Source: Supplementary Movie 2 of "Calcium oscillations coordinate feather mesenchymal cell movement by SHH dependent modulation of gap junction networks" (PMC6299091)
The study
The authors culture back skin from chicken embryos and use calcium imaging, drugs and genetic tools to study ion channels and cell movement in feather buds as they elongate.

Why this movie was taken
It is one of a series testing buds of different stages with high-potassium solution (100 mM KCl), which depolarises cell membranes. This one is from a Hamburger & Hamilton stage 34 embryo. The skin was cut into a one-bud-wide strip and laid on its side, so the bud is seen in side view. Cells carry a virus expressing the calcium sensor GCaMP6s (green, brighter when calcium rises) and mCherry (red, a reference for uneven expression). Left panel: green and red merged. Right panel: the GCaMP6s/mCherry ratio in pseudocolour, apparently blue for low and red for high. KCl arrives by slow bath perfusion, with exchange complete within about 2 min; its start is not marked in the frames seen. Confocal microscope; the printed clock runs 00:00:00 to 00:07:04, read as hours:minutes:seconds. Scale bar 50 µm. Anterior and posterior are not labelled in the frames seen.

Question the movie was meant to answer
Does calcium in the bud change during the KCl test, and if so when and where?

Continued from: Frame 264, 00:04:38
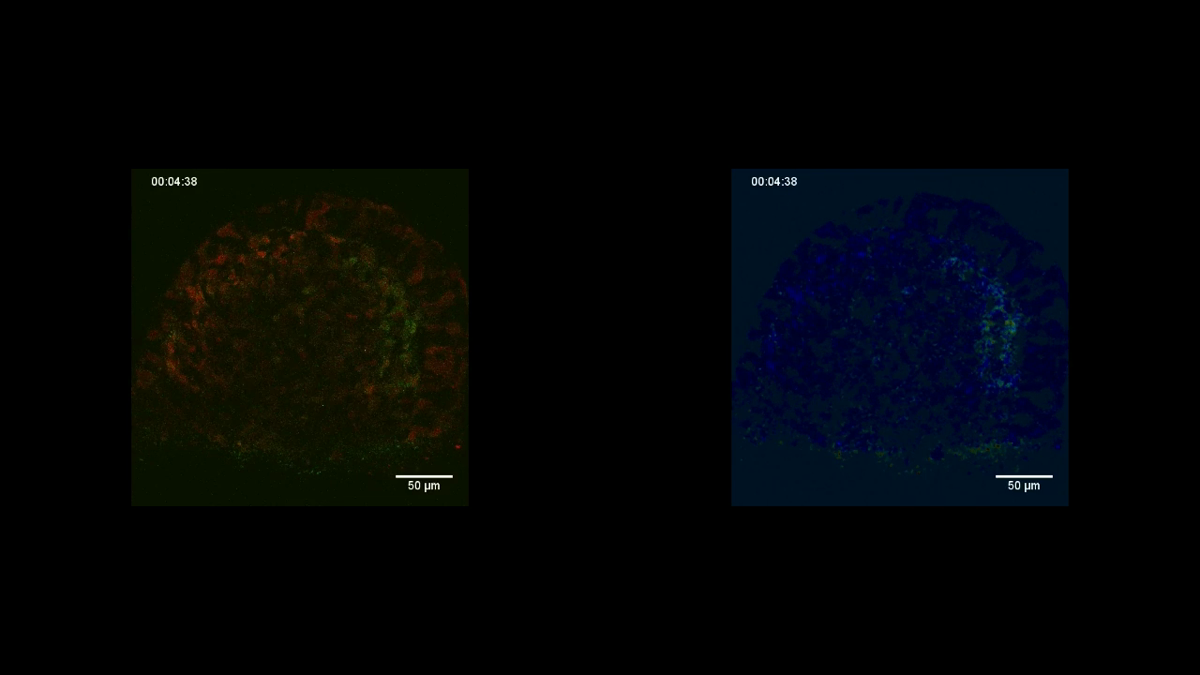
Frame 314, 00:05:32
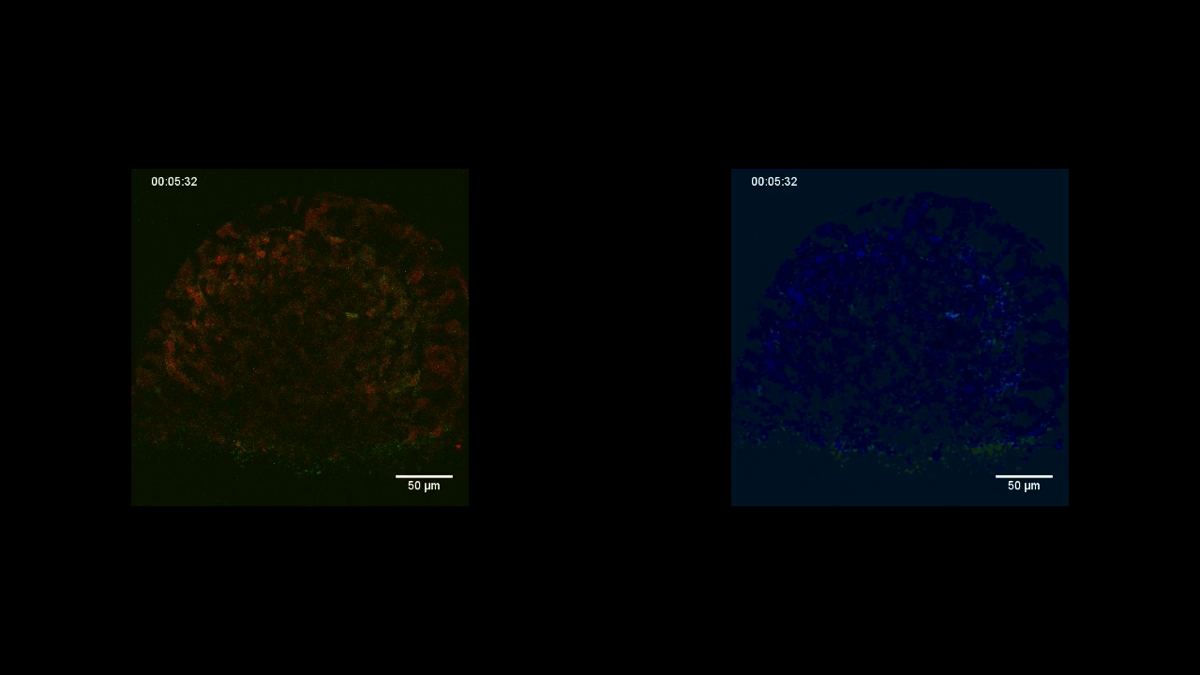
The flank mesenchyme has now cleared most of its KCl-evoked calcium, and the bud is returning to scattered single-cell signalling. The subepithelial band still has strong mid-flank cells at 4:45, then fades gradually and is only a faint speckle by 5:32. Falling potassium probably lets membranes repolarise and channels close while pumps restore low calcium. This recovery suggests a reversible response rather than cell damage, although bleaching may exaggerate its completeness.

The epithelium is not inert: near the tip, on the less responsive side, one cell switches on within about 3 s at 4:51, stays bright in GCaMP6s through 5:04, is nearly dark by 5:07, fires again at 5:23-5:26 and is dark by 5:32. A second epithelial cell near the apex flashes at 5:01-5:04, and a small spot at the inner edge of the epithelium over the responding flank flashes at 5:13. Repetition during washout suggests ER release and refilling, though residual potassium could contribute. So the epithelium's earlier silence meant no sustained KCl response, not an inability to raise calcium.

At 5:32 the slender mesenchymal cell at the band's inner edge lights alone. It is the same cell that pulsed at 28 s and weakly near 2:32, yet it stayed low throughout the KCl plateau, so firing spontaneous pulses does not by itself make a cell respond to depolarisation.

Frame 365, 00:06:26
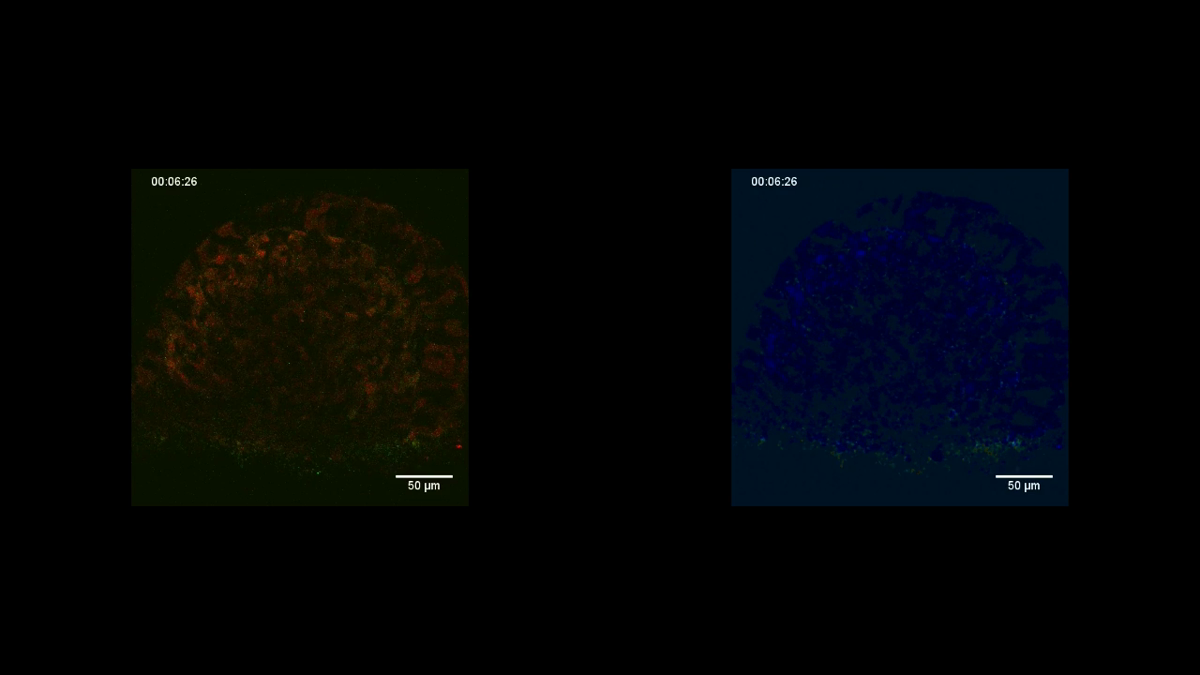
The flank mesenchyme finishes its recovery, leaving almost the whole bud at low calcium. The slender cell inside the band is nearly back to baseline by 5:39, when another mesenchymal cell low on the same flank fires. It weakens by 5:48 and is gone by 5:58, and neighbouring cells do not follow, so these look like independent pulses of release or entry followed by pumping rather than a second KCl response.

After that the band sinks to a faint speckle, with only weak flicker low on the flank, and the epithelium stays low. The flank's bias is now weaker than before KCl: its GCaMP6s has halved since 2:00, and so has the core's, while the opposite flank has lost about a quarter and mCherry is almost unchanged. Uniform bleaching does not easily explain that difference. The cells may be less excitable, with channels still inactivated or ER stores not yet refilled, but KCl need not be the cause: a companion bud of the same stage, filmed without KCl, also dims in one flank and its core over minutes. mCherry still outlines the cells in place, so there is no sign that the responding tissue was lost, which supports a reversible response.

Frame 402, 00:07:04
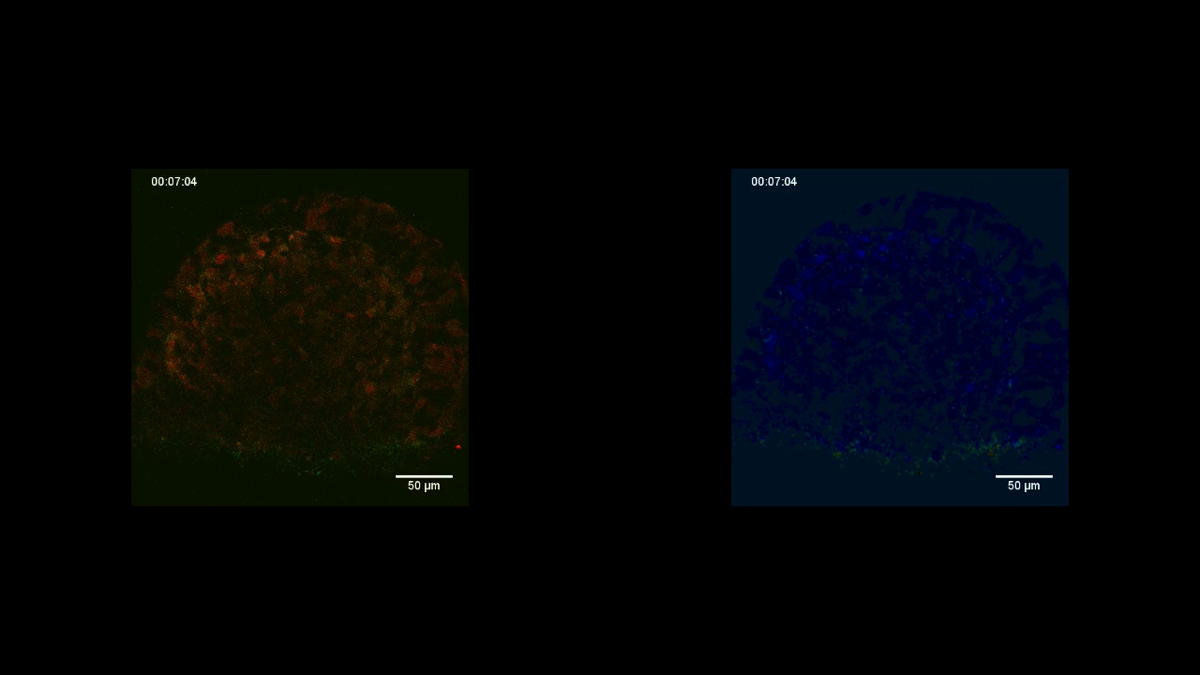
The bud ends the movie at low calcium, with isolated cells still signalling but no second collective rise. A cell at the inner edge of the epithelium over the responding flank brightens in both GCaMP6s and ratio at 6:42 only, having been quiet at 6:36, and is dark again by 6:45. Its neighbours stay low, consistent with brief release or entry that is pumped away within seconds. It also shows that lasting bleaching has not hidden strong pulses. Two mesenchymal cells rise more gently: one on the upper opposite flank, near 6:36-6:39, and one low on the inner side of the responding flank, near 6:36-6:42. Each signals alone and over several seconds, so single-cell activity continues in both flanks after washout.

Calcium therefore does change during the KCl test: the mesenchyme first dips to a low near 2:48, then rises from about 2:54, is highest at about 3:26-3:45 and has largely recovered by 5:32, mainly in the subepithelial mesenchyme of one flank. Those cells are probably richer in functional voltage-gated calcium channels, with pumps restoring baseline after washout. Without a channel blocker, a second KCl pulse or a labelled axis, this movie cannot prove the channel, show lasting responsiveness or identify the flank as posterior.

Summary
This feather bud has a mesenchymal core under an epithelial cap. Its cells hold cytosolic calcium low with pumps; high potassium depolarises membranes and should raise calcium in cells with functional voltage-gated channels. Before KCl, the mesenchyme beneath one flank had a modestly higher GCaMP6s/mCherry ratio, and scattered cells fired brief, unsynchronised pulses. The KCl label was on from 2:00 to 4:00. The first collective change was a fall: from about 2:28 to 2:48 GCaMP6s dropped by about 30% in that flank and the core, but much less in the epithelium and opposite flank. A low patch on the flank then brightened near 2:54, and by 3:07 a subepithelial band was rising. The delay fits slow bath exchange. The band was highest from about 3:26 to 3:45 and began to slip before KCl was switched off, then fell over tens of seconds, largely recovering by 5:32. The core rose only weakly, while the epithelium and opposite flank showed no sustained response. Channel inactivation, washout and pumping probably share the recovery. Isolated pulses continued in both layers, and the bud ended at low calcium, its flank bias much reduced.

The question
Yes, calcium changes during the KCl test. It dips, then rises collectively from about 2:54, about a minute after the label appears, and mainly in the subepithelial mesenchyme of one flank. Comparing 2:28 with 2:48 shows the dip, 2:48 with 3:29 the rise, 4:38 the localised, declining response and 5:32-7:04 the recovery. In the band GCaMP6s rises nearly fourfold from the 2:48 low, so the ratio change is not just falling mCherry. The frames leave anterior and posterior unlabelled; the published legend calls the responding tissue posterior mesenchyme. This one bud cannot prove voltage-gated entry, since there is no channel blocker, calcium-free bath or osmotic control. Companion movies help: a stage 31 bud rises with nearly the same delay after KCl, and with nifedipine, a voltage-gated channel blocker, a stage 35 explant responds much less than the untreated one. They also urge caution, because the stage 31 bud shows a collective signal in its responding region before any KCl.

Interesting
First, the dip before the rise. It is too fast and regional for bleaching, and the no-KCl bud of this stage shows only slow drift. I am confident of the fall; the cause is a guess. Mild depolarisation may reduce entry through channels open at rest, as it does for CRAC channels in T cells (PMC7781540), before voltage-gated channels open. A CRAC blocker, stepped KCl doses and a perfusion-only control would test it.

Second, spontaneous pulses and the KCl response are separable. One slender mesenchymal cell fires at 0:28, near 2:32 and at 5:32 but stays low through the plateau. Epithelial cells also lack a sustained KCl response yet pulse alone, one at 2:00 and 2:41, another at 4:51-5:04 and 5:23-5:26. ER release is a guess. Emptying stores with thapsigargin or removing external calcium would separate release from entry.

Third, the low patch rises first and drops sharply by 4:04, while mid-flank cells stay high past 4:38. The rest of the band follows within seconds, with no travelling front. Cells may differ in threshold, inactivation or pumping, but uneven KCl delivery could mimic this; a dye in the perfusate and gap-junction blockers would help. The same flank also had the higher resting ratio, perhaps because its cells rest more depolarised. Its bias is weaker at 7:04, but similar regional fading occurs without KCl, so that loss cannot be credited to the test.

